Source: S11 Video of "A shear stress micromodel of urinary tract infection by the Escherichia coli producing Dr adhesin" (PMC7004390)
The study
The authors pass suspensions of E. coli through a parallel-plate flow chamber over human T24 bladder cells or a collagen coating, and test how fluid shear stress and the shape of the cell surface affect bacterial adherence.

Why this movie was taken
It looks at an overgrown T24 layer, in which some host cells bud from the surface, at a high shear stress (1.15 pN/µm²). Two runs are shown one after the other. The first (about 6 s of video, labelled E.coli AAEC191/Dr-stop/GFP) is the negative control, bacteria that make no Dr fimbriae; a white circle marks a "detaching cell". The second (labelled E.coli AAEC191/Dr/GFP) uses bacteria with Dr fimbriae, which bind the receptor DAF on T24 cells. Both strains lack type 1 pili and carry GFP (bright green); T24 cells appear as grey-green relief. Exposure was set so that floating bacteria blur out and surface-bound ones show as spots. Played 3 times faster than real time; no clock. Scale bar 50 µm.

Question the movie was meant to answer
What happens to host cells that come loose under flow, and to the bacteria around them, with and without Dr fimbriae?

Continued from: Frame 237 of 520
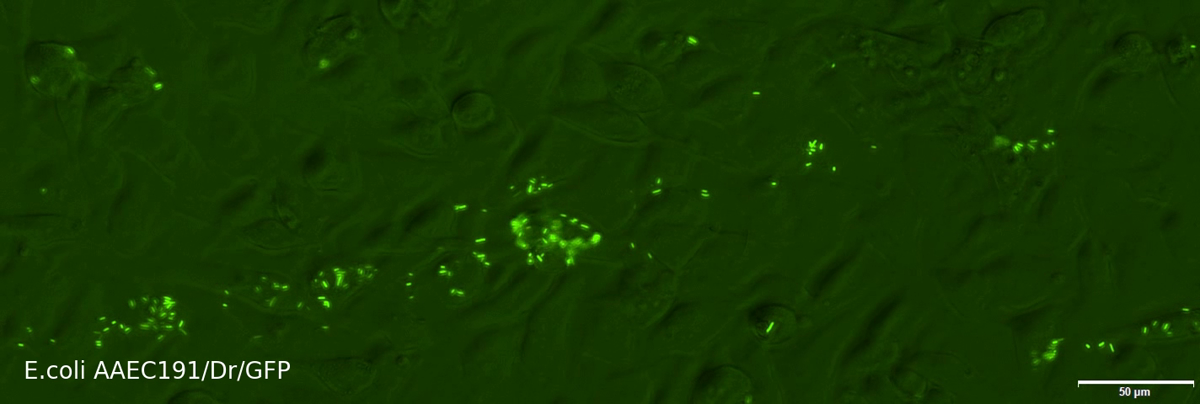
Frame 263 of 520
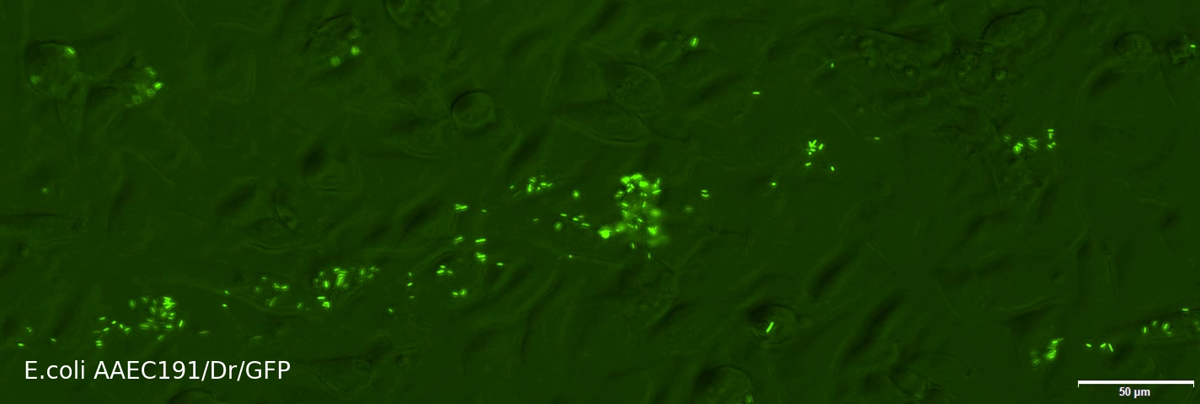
The bacteria-coated T24 cell gives further evidence of rolling, and bacteria already on the layer seem to supply the pivot. Its rear first blurs and swings about 15 µm downstream and sideways while the front barely advances, so the body shortens and stands taller. Where the front meets the last rod of the attached row, a bright cluster of rods forms and drifts only some 6 µm as the body passes over, becoming the middle and finally the trailing edge. Fimbriae on that layer-held rod and on the cell's own coat probably bound DAF on both surfaces, making a contact around which drag turned the cell. Stretching from a held rear, my earlier alternative, does not explain this front-to-rear exchange.

The body has moved on by roughly 35 µm, and its blurred upper rim has sharpened into separate rods, probably making the next contacts. The line of rods now exposed behind it is mostly not new trail: these rods were on the layer before the cell arrived and keep their places after being overrun. Only a few rods beside them are additions.

Upstream, soft GFP signals shift and multiply on raised, bud-like cells, probably from bacteria arriving or repositioning there, though wobbling buds could contribute. Most established patches hold.

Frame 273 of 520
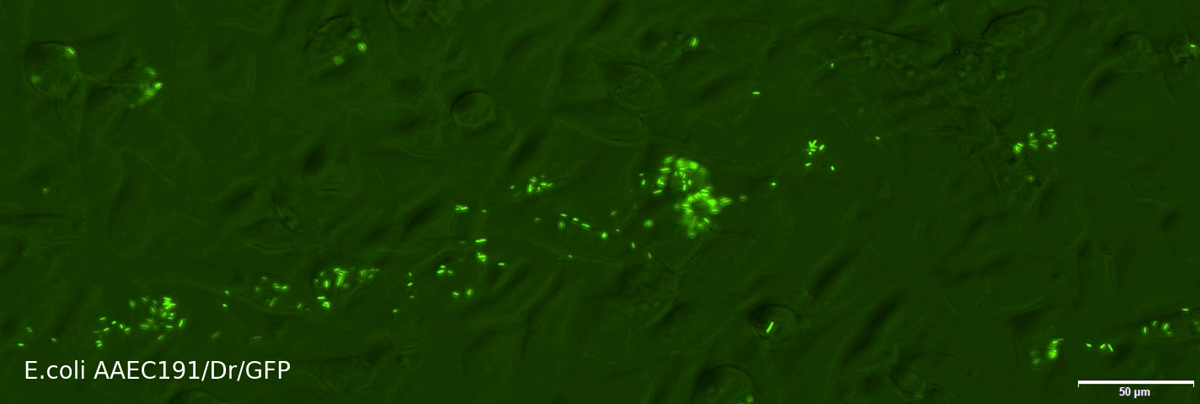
The bacteria-coated T24 cell rolls on another 25 µm or so, over bacteria that were already on the layer. A sharp rod and its neighbour lay ahead of the cell well before it came. The rod keeps exactly the same spot while the body passes over it, going from the leading edge to the trailing edge. Its bonds to the layer therefore outlast the cell's passage, and it may have bridged to the cell for a time. It does not by itself prove rolling, because a sliding cell would pass over a fixed rod in the same way; the changing focus of the coat is the better sign here.

First the rear strand of bacteria parts, leaving a bright rod or pair close to the end of the older row. The body then swings downstream, compact and blurred, and settles into two rounded, bacteria-rimmed parts, favouring a two-lobed cell or a pair of cells. A blurred tuft of bacteria reaches out ahead of it and sharpens, probably as it comes down to make the next contact. The advancing body also overruns a second pair already held on the layer.

Several new rods stay behind, extending the trail. One bacterium beside it slips and appears to drift downstream, while the older patches largely hold.

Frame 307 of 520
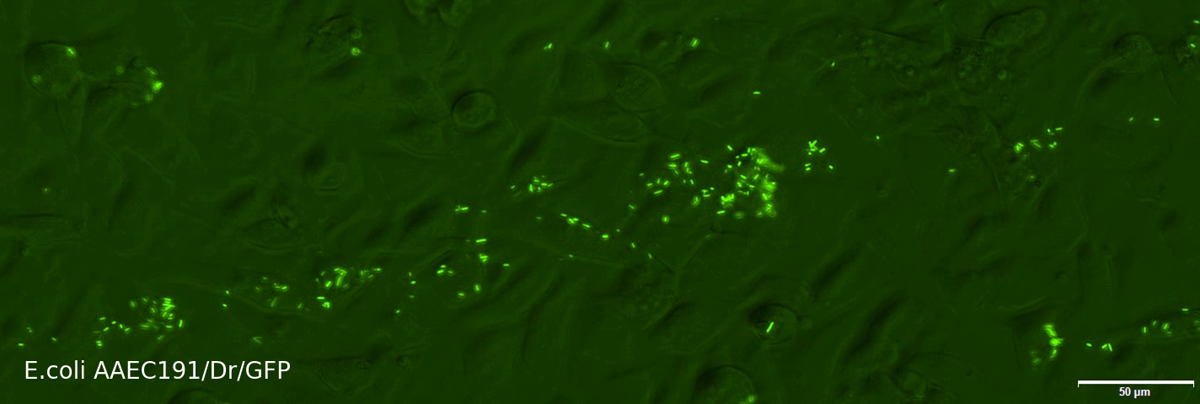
The bacteria-coated T24 cell now advances in fairly continuous small steps, covering about 25 µm and leaving one of its denser patches of Dr-fimbriated E. coli on the layer. The tuft ahead of it folds in, and sharp rods appear there, as expected if it came down and made contact. As the body moves on, a dozen or more rods under its rear stay fixed and are exposed. Their bonds to the layer probably outlasted those to the cell. Slower passage may have given more fimbriae time to engage DAF below, weakly supporting the contact-time idea.

Two bacteria-rimmed outlines with rods crowded between them strengthen the two-lobed cell or pair reading. At the end, the front blurs and swings out while sharp rods hold behind, probably another pivot, and reaches a bacterium already on the layer.

Single bacteria also lodge well away from its path, and some stay, so direct capture from the flow probably continues alongside seeding.

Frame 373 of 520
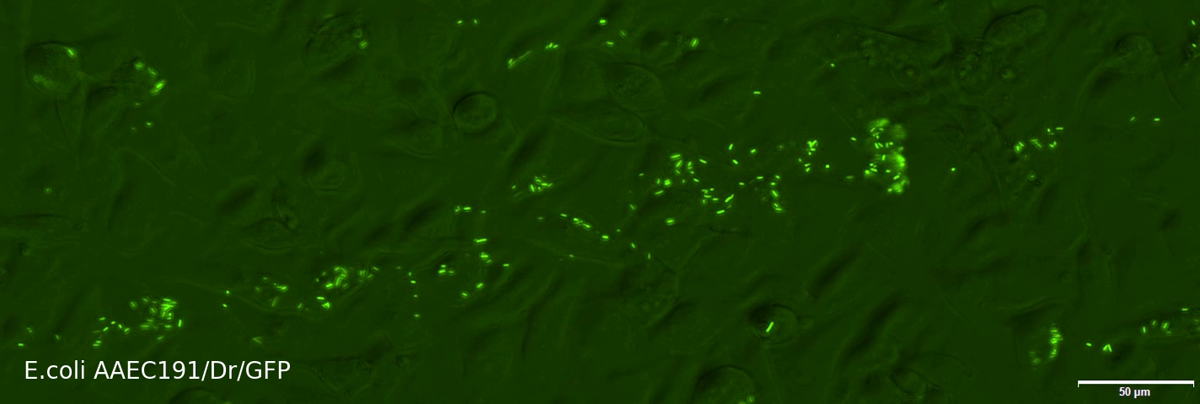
The bacteria-coated T24 cell rolls another 55-60 µm downstream, over a group of bacteria already held on the layer. It advances slowly at first, then its rear lets go and moves nearly 30 µm in a few quick steps. Meanwhile its lower lobe swings in and the paired outline folds into a compact, partly blurred band, consistent with another pivot.

Most of the overrun group, including a distinctive Y-shaped cluster, reappears behind the cell in almost the same arrangement. Its bonds to the layer therefore survived the cell's passage and may have bridged to it for a time. As with the rods and pairs it crossed earlier, most were overrun rather than picked up, though one rod is missing. A short strand from the cell's lower edge also held fast and was left behind, extending the trail.

At the upper margin, a blurred GFP-marked body, probably a second bacteria-coated cell, creeps downstream and disappears. Sharp rods then appear near its path and beyond, perhaps shed by it or captured from the flow.

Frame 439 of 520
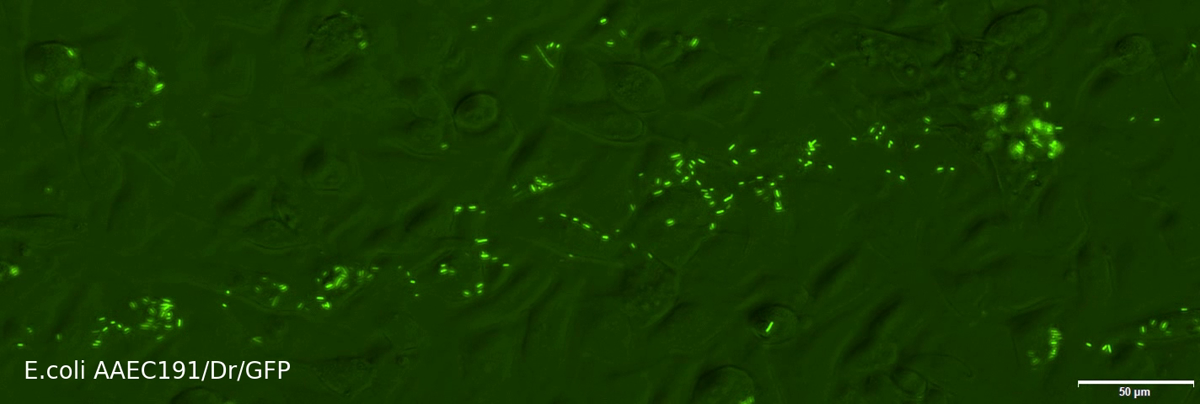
The bacteria-coated T24 cell rolls or pivots about 60 µm farther, climbing onto uneven relief while its seeded trail thins. Its advance slows midway as its body spreads into a rounder, loosely outlined aggregate with sharp rods at the rear. That contact then gives way and the cell lurches about 20 µm. Afterwards much of its coat stays blurred, probably carried above focus over raised cells, with only a few bacteria low enough to engage DAF below.

It first leaves a small group of rods, then only scattered singles and pairs. Repeated transfer may be depleting the coat, but poorer contact on this relief or shorter bond times would also explain it. One rod ahead of the cell keeps its exact place until it emerges behind, again overrun rather than picked up. The cell ends over the downstream group I noted earlier.

Nearby, a newly arrived bacterium slips roughly 10 µm and slows to a stop, as expected for accumulating Dr–DAF bonds. The older patches largely hold.

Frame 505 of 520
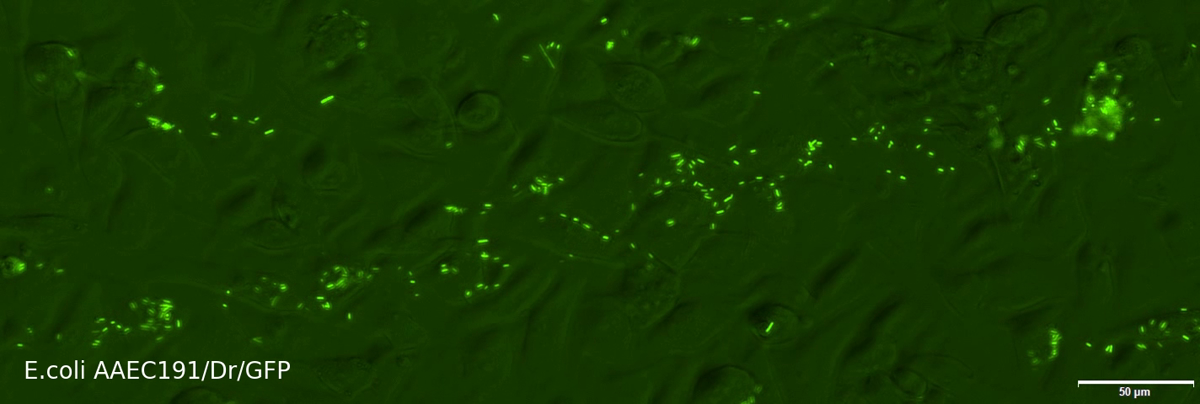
The bacteria-coated T24 cell slows, creeping roughly 30 µm downstream in small steps, and uncovers the group of bacteria it had reached. As it crosses the uneven relief, its blurred coat sharpens into rods around two adjoining rounded outlines, making a pair of cells more likely, though a two-lobed cell remains possible. Several sharp rods appear one after another at its rear, but nearly all match, in place and arrangement, the group that was there before the cell came. They were overrun and kept their bonds to the layer. Only a rod or two and some softer signals upstream, probably bacteria on raised cells, seem to be new deposits. Seeding has therefore stayed sparse here. The coat still looks dense, so poor contact with the relief seems at least as likely as depletion, but neither is tested. At the end the lower body blurs and pushes forward, probably another pivot.

Near the upstream buds, a separate row of Dr-fimbriated bacteria appears quickly, then some members slip downstream and spread out while one long, bright rod holds. They may have been shed from a bud or captured as a clump whose bonds then redistributed. Older patches largely hold, so bacteria left on the layer remain after the cell passes.

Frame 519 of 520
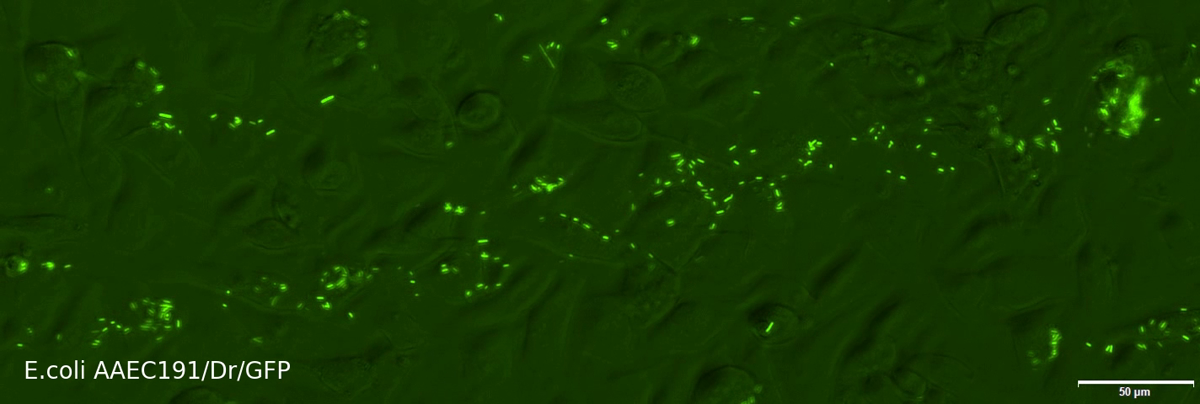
The bacteria-coated T24 cell is beginning another pivot, and the movie ends before it is complete. Its blurred front advances about 10 µm and spreads across the flow into a tall crest, while several sharp rods in the middle and one at the upper rear barely move. Those rods are probably Dr–DAF contacts carrying the drag as the body turns or stretches over them.

A blurred tail at the lower rear is drawn out, then releases. A bacterium appears where it had been and afterwards seems to shift upstream to the older trail. A stretched membrane tether recoiling could do this, but one bacterium leaving and another being captured would look similar.

Just ahead, a bacterium appears, slips downstream and slows near the edge of view; it may be shed or newly captured. Most of the trail persists. In these two runs, then, the Dr-stop cell that came loose crept along the layer for several seconds and was then lost to the flow, whereas this coated cell stayed on the layer for minutes and left bacteria along its path.

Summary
T24 cells are held in an overgrown layer by adhesions that drag can break. Dr fimbriae can add bacterial bridges to DAF on other cells. Times are approximate: the 6 s first run implies about 0.75 s of real time per frame.

In the Dr-stop run, one cell came loose. The circled cell slipped by frame 7, crept on across the layer, and was swept away between frames 18 and 19 (about 14 s), having moved some 50 µm, latterly at about 6 µm/s.

In the Dr run, a bacteria-coated T24 cell, possibly a pair, jumped downstream by frame 33 but was recaptured by frame 47 (about 17 s into this run). It then travelled about 440 µm by frame 519 (about 6 min), averaging roughly 1.2 µm/s, through repeated holding, creep and release. Rods in its coat moved at very different speeds at once (frame 111), and a cluster passed from its front to its rear while almost fixed (frame 263), the best evidence of rolling. Rods left behind formed a lasting trail. Other bacteria arrived away from this path, and some slipped and stopped.

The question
The movie answers this partly. Without Dr fimbriae, the loosened cell dragged along the layer for several seconds and was then lost, and no bacterium was clearly retained (frames 7–23). With them, a coated cell moved more slowly, stayed on the layer for minutes, and seeded bacteria along its path (frames 33–519). Frames 79, 237 and 307 show rods exposed as the cell moved on; frame 519 shows that most of the trail persisted. Slow movement alone is therefore not special to Dr; the lasting hold and the seeding are what differ here.

The contrast is one cell against one cell, on different layers, and the control was very short. DAF dependence was not tested here, and some trail bacteria were there beforehand or came from the fluid. In the companion recording of budding cells at lower shear (S10 Video), Dr bacteria collect on and downstream of a bud that stays put, so direct capture can also build such patches. The movie cannot show how often rolling occurs.

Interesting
1. Bacteria already on the layer survived being overrun: a single rod (frame 237), a row (frame 263), pairs (frames 273–307), a Y-shaped cluster (frame 373) and a later group (frame 505). Their bonds below may be more numerous or older than those to the passing cell, and they may serve it as footholds. The survival is quite certain, the cause is not. Test: image fimbriae and DAF at the contact, and vary contact time.

2. Seeding was uneven. Roughly 18 rods were added in the first 45 µm and 20 in a later 50 µm (frames 273–307), but only about two sharp rods in the last 30 µm, over rough relief, although the coat still looked dense. Local contact, time in contact or a changing coat could explain this. Confidence is good for the unevenness, low for its cause. Test: coat cells with one fluorescent strain, then flow another or bacteria-free medium over flat and budding layers.

3. Single bacteria slipped several micrometres and stopped (frames 79, 111 and 439). Bonds may break and re-form, or fimbriae may extend under load. Motion is likely, and one rod could be followed step by step (frames 45–50), though replacement of one rod by another could mimic some steps; the mechanism is unknown. Test: faster tracking at several shear stresses, with DAF blocked or removed.

